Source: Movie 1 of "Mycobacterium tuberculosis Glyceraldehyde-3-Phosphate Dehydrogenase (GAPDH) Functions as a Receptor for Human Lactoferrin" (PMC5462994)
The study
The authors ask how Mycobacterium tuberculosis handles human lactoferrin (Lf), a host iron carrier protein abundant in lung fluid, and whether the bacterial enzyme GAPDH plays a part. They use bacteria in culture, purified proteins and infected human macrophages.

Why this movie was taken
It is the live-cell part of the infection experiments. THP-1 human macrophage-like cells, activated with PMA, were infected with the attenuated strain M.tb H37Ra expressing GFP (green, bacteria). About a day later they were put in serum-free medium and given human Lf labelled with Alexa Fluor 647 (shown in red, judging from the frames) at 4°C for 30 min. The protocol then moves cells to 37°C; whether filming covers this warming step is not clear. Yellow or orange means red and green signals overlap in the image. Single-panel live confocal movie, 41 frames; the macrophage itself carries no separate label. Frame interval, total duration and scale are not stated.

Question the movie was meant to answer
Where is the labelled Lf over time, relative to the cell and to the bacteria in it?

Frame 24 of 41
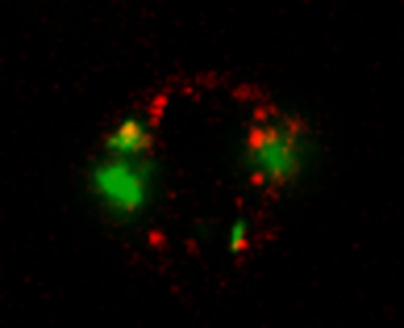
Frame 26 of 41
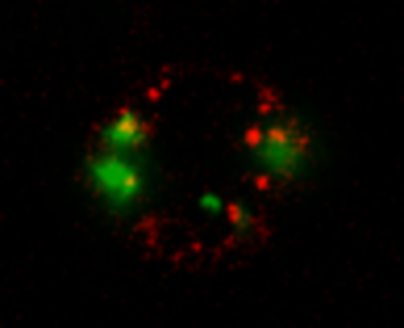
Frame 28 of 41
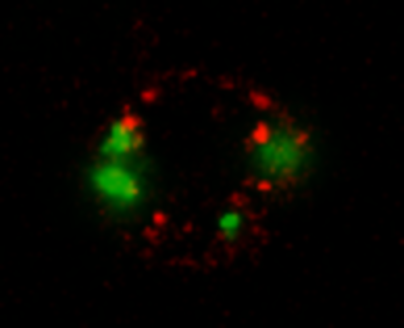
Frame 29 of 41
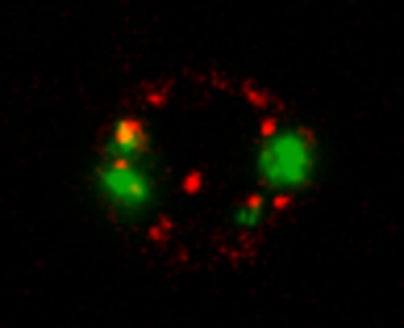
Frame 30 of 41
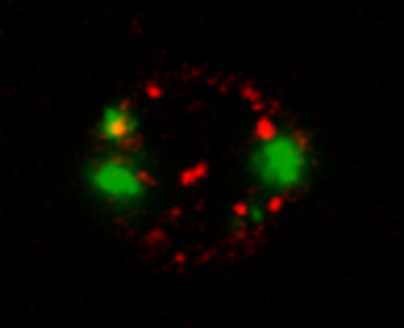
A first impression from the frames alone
Two neighbouring bacterial groups differ strongly in Lf association. Seen: from frame 24 the small group keeps a bright, overlapping Lf signal that grows into two thick bodies. The large clump is only a few micrometre-scale body widths away at most, yet shows only transient specks and corner contacts. The nearby Lf supply is similar, since puncta pass between the two groups (frames 29-30, 35-37). Known: mycobacterial phagosomes in one cell can differ in maturation and in fusion with endosomes. Inference: the small group's phagosomes may be open to early or recycling endosomes while the large clump's are not, for example because it is tightly packed, at a different stage, or not enclosed in the same way. The large clump's saturated GFP could also hide weak Lf, and its contacts could lie at other depths.

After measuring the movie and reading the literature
Neighbouring bacterial clusters show unequal lactoferrin overlap
In the one infected macrophage filmed, labelled lactoferrin overlaps a small cluster of tuberculosis bacteria in all of the last 18 frames but barely the large clump beside it; whether the two clusters truly differ, or were only cut at different depths, cannot be told from a single optical slice.

The deciding test cannot be run: the movie is one optical slice of one macrophage, with no z-stack, compartment marker or companion movie.

What is seen is a contrast between one pair of bacterial clusters. Red lactoferrin lies in the small upper-left cluster in 18 of 18 frames from frame 24, and its mean rises from 8.6 (frames 8-22) to 74.7 (24-41); the clump below goes from 4.7 to 10.3. Overexposed green does not hide it: red displays over clipped green, and in the unclipped band 32.5% of the small cluster but 0.75% of the clump carries red. The clump core is touched in 7 of 18 frames.

The reader's 'similar supply' is half right. Within 50 px, bright lactoferrin is comparable (1.16% beside the small cluster, 1.45% beside the clump); within 20 px it is far denser beside the small cluster (1.60 against 0.11%). The late thick bodies are not on well-focused bacteria: in frames 37-41 almost no red lies on bright green, as the small cluster fades and blurs.

My leading explanation, at about 45%, is that lactoferrin sits on or beside clusters and the slice decides what is seen. A third cluster supports it only partly: of three abrupt changes in its green signal, two switch red off or on, but in the third red had already gone, and frames 29-41 show no relation. A fourth, small set of bacilli has lactoferrin beside it in 10 of 12 frames and on it in 4. Against the slice explanation, red jumps at frame 24 and overlaps in-focus bacteria in the small cluster through frame 36, before the main fading, and the clump's visible rim is nearly empty. A true difference in phagosome access stays at about 28%, local supply at about 15%. Cause and mechanism are untested.

No rule about cluster size follows: the fourth group is small yet rarely overlapped, and Figure 4A shows lactoferrin over a large mass.

The paper cites the movie for endocytosis and co-localisation and compares no clusters in the passages read. Figure 4C shows uneven lactoferrin over bacteria without comment; Figures 1, 2, 3 and 5 show other experiments. The nearest paper opened, PMC8674758, reports that an acid-compartment dye per bacillus falls with aggregate size; PMC5432432 notes phagosomal autonomy within one cell. What is left as new is one pair of clusters, with a different cargo. Z-stacks over time across many cells would decide.

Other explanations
1. True difference in phagosome access to Lf-carrying endosomes (about 28%). For: overlap on in-focus bacteria, higher than in the clump in 10 of 10 frames (24-33), and the clump's empty unclipped rim; comparable Lf within 50 px of both groups. Phagosomal autonomy within one cell is known. Against: no marker, one pair; the late overlap is on blurred green; and the small lower-right bacilli, also a small group, are overlapped in only 4 of 12 frames, so small size alone does not give overlap.

2. Local supply or position (about 15%). For: within 20 px bright Lf is about 14 times denser beside the small group (1.60 vs 0.11%), with puncta coming from the rim above it from frame 23. Against: within 50 px the order reverses (1.16 vs 1.45%); near-surround Lf may belong to the small group's own compartment.

3. Lf bodies parked above or below the small group, no shared compartment (about 8%). For: frames 37-41. Against: red stays for 18 of 18 frames, and 199/231 red px lie on bright green at frame 24.

4. GFP lost from the small group after Lf delivery (about 3%). For: fading is specific to this group and follows red. Against: sharpness also falls; M. tuberculosis was reported to hold its internal pH in acidic compartments.

5. Clipped GFP hides Lf (about 1%). Against: checks.

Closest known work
Nearest: PMC8674758 (opened in passages). In human macrophages, LysoTracker per M. tuberculosis bacillus falls as aggregate size grows, fitted by a surface-to-volume model. Same: an endolysosomal signal is lower on larger aggregates. Differs: fixed time point, acid dye, measured per cell. Left as new: only that one Lf-overlapping and one nearly Lf-free group lie side by side in one cell, over time.

PMC5432432 (opened in passages): tight and spacious phagosomes, and 'phagosomal autonomy within the same cells'. Differs: Rab20, wild-type versus RD1 mutant, no Lf.

PMC9040869 (opened in passages): live tracking of M. tuberculosis regions, LysoTracker association very heterogeneous over time. Differs: acid dye.

PMC5570494 (opened in passages): mycobacterial phagosomes heterogeneous; cites access to transferrin and Rab11 recycling endosomes. Differs: M. avium, no Lf.

PMC2192850 (transferrin access to the M. tuberculosis phagosome): tried, not in the open collection, untested. PMC5462994 is the source paper.

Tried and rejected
A first split of the two left groups cut in the wrong place in frames 21-25, 28, 29 and 31; the affected small-group and clump values were discarded and redone.

My earlier statement that the right group switches at three transitions is withdrawn: 2 of 3. My earlier statement that nearby supply is simply unequal is narrowed: true within 20 px, not within 50 px.

Green clipping as the cause: rejected. The rotated-mask control puts mean clump-core red below the mean elsewhere (8.6 vs 22.3), but interior and rim positions differ, so it is a rough null. Sharpness is affected by clipping and is not compared between groups. Bleaching of GFP: the clump's steady green argues against it. A background check for frames 3-6 was cut short in the output, so a change of settings there remains possible.

